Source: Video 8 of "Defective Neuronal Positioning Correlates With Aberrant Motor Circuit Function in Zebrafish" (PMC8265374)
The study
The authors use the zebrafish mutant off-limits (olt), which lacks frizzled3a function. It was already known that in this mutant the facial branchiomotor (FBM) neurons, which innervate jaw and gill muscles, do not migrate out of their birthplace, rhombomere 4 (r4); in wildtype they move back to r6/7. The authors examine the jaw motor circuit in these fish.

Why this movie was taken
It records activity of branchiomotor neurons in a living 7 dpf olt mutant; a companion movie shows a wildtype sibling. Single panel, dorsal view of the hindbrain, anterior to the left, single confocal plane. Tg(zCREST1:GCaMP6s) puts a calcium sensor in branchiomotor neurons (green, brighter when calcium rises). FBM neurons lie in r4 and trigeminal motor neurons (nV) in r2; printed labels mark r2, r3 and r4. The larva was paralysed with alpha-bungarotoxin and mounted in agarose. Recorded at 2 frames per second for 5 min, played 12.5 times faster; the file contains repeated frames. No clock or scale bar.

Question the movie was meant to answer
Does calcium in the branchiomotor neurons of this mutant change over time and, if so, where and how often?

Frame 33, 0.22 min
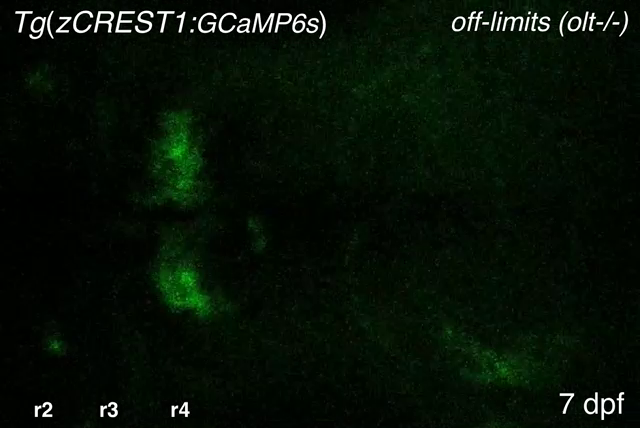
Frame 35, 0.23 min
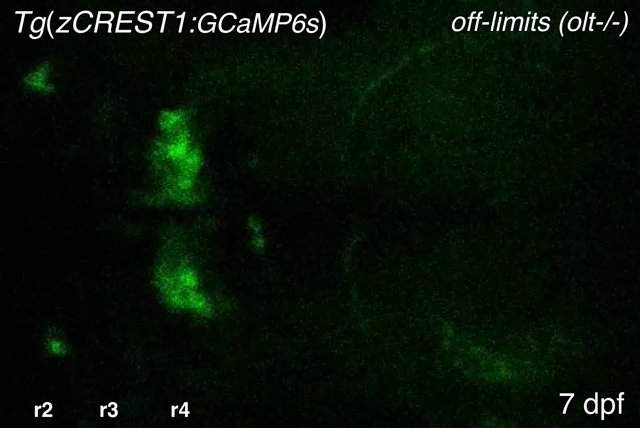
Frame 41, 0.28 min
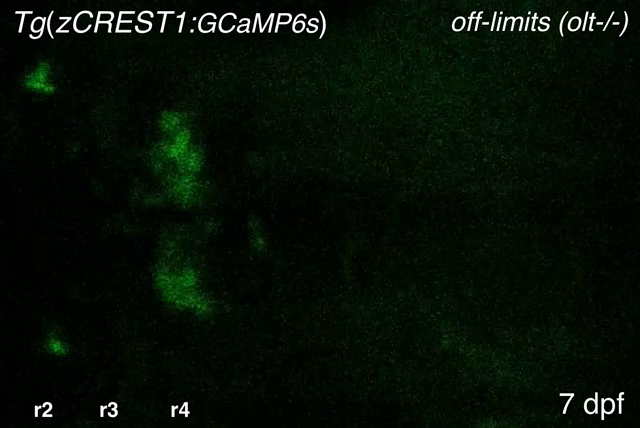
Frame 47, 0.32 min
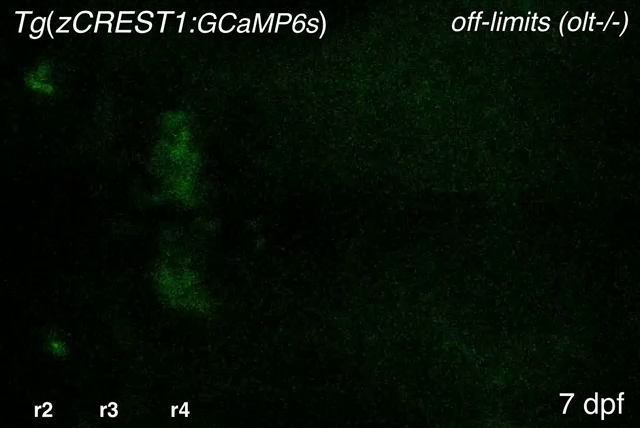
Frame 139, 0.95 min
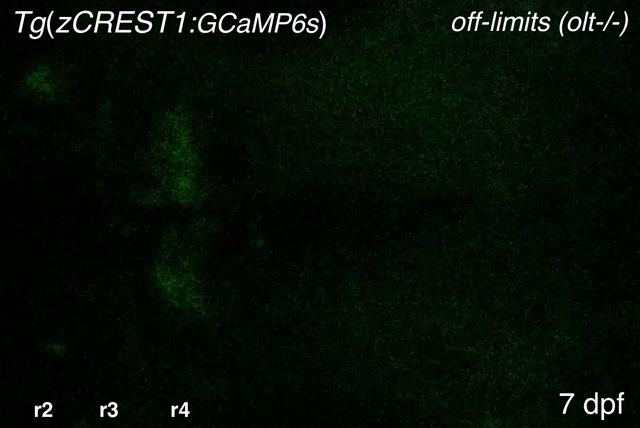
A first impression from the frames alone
Unmigrated FBM neurons seem to be recruited in different subsets in different bursts. Seen: at 0.22-0.28 min the FBM cluster with the stronger resting signal is active along most of its length, and its lateral end shows a distinct bright group. At 1.00 and 4.43 min the brightest part of the same cluster is its base next to the midline, and the lateral end hardly gains. At 2.19-2.22 min the middle of the cluster dominates. The bright zone therefore moves between bursts and does not simply scale with burst size. Established: FBM neurons innervate several muscles with different actions on the jaw and gill cover. Inference: functional FBM pools may keep separate inputs and some spatial order even when the nucleus stays in r4, so migration would not be needed for pool-specific wiring. Unequal expression or depth cannot by itself explain a pattern that changes between bursts. A small change of focus could contribute.

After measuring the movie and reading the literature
Stranded jaw neurons fire in changing groups
In one zebrafish mutant whose facial motor neurons stay at their birthplace, different parts of the stranded cluster light up in different bursts, and the correctly placed cluster in one normal sibling also changes its pattern from burst to burst.

Facial branchiomotor neurons drive jaw and gill muscles. In off-limits mutants they stay in rhombomere 4. The first reader thought that different parts of this stranded nucleus light up in different bursts, and inferred that functional pools survive without migration. Muscle identity, depth and single cells cannot be tested here, and there is one mutant and one sibling.

The observation holds for the upper cluster. Of eight activity peaks, the lateral end joined strongly in two. Burst 1 raised it by 40 grey levels and the medial base by 27; at 1.00 min the values were 1.9 and 12.6, at 4.43 min 2.2 and 14.6, with errors below 0.7. At 2.19 min the middle rose 46, as in burst 1, but the lateral end only 12. Alternate frames of one burst give matching maps (r 0.87-0.99), while burst 1 and the small bursts share r 0.20-0.56. The lower cluster is less variable: its six small peaks have nearly one map, and mainly burst 1 differs.

Artefacts do not readily explain this. Sideways movement is under half a pixel and nothing dims during bursts. Background texture does change in the two largest bursts, so a small focus change there remains possible. Small bursts with normal texture still differ: an anterior-medial spot responds in five of six and hardly in the last.

Is it separate drive, or simply stronger bursts recruiting more cells? Strength explains much: the lateral end joins exactly the two largest peaks, and 22 of 28 burst pairs show no reversal. The exceptions above argue for partly separate drive. The sibling's r6 nucleus supports this: over 11 peaks its lateral/medial ratio runs from 0.14 to 0.99, and the largest medial peak has the lowest ratio. The sibling drifts, but its pattern also switches within 6 s with a 0.6-pixel shift. In the sibling, 11 of 14 lateral peaks coincide with posterior hindbrain signal. In the mutant that link rests on two bursts and vanishes without them.

So changing recruitment is seen; pools, wiring and independence from migration are inferred. Some lateral cells could be sensory efferents, which are born in r4 and copy swim commands. The paper pools both sides into one trace and does not report subsets. McArthur and Fetcho (2017), not openable, is described as finding preserved organisation by age and target muscle in two other migration mutants. This is a new case of a known kind; it needs several fish, volumetric imaging and muscle tracing.

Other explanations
(a) Recruitment by strength, lateral cells having a higher threshold: about 25% as the whole explanation in the mutant. For: lateral cells respond in exactly the two largest of 8 peaks; 22 of 28 burst pairs show no block reversing. Against: bursts 1 and 6b drive the middle equally but the lateral end 3.4-fold differently; the anterior-medial spot is weaker in 6b than in burst 2 although the middle rises 4.5-fold more; wildtype reverses the size order.
(b) Focus or movement as main cause: about 7%. For: texture match drops in bursts 1 and 6b; the wildtype field drifts. Against: no lateral shift or darkening in the mutant, and small bursts with normal texture still differ (spot 9.1 in burst 4, 1.9 in burst 7); wildtype switches within 6 s with 0.6 px shift.
(c) Some lateral cells are efferents to ear or lateral line, not jaw motor neurons: about 20%, compatible with separate drive. For: rostral efferents migrate from r4 to r6 and efferents copy the swim command; lateral signal goes with posterior signal. Against: zCREST1 labelling of them was not established; swimming was not recorded; the authors call the cells FBM.
(d) Axons or dendrites rather than somata: about 30% for the anterior-medial spot; possible elsewhere in the medial zone too.
(e) Raster or blended frames affect onset frames (33, 317), not multi-frame averages.
(f) Unequal expression or depth: excluded as sole cause, because the pattern changes.

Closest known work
Nearest paper opened on this question: PMC8265374 itself. It summarises McArthur and Fetcho 2017 (Current Biology; NOT opened, not found in searches of): in llk and pk1b mutants, organisation by age and target muscle was kept, and recordings of single FBM neurons and calcium imaging of groups resembled siblings. PMC7599068 (opened) adds that facial subnuclei have stereotyped topography by muscle and that respiratory behaviour survives rostrocaudal displacement when that topography is kept. Same: unmigrated FBM neurons with preserved organisation. Differs: scribble1a and prickle1b there, fzd3a here. Left as new: burst-by-burst change of the active zone within one stranded fzd3a nucleus, unless the unopened original shows it for its mutants.
PMC3281908 (opened): mouse looptail, respiratory oscillators work despite displaced facial neurons; not subsets of motor neurons.
PMC13061224 (opened), PMC6947483 (opened): basis of the efferent rival. PMC9845735 (opened): migration only.

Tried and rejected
NMF gave strong-burst, all-burst and burst-1 components, but also noise and onset components, so I rely on ROI and block tests. Whole-trace correlations among the main cluster ROIs are dominated by large bursts (mostly r 0.78-0.98). A lateral-posterior link in the mutant (partial r 0.56-0.75) fails without bursts 1 and 6b (0.06); the medial base also kept a partial r of 0.36 with the patch given the lateral end. A second posterior region, further back, rises in bursts 3 and 7 (z 11, 17), when the lateral end stays low, so posterior activity as such does not predict it. Bilateral change in all bursts: rejected, lower cluster nearly constant among small bursts. Wildtype map comparisons far apart in time: not used as proof because of drift. Efferent identity looked for, not established. No claim on event rates by type: one fish each.

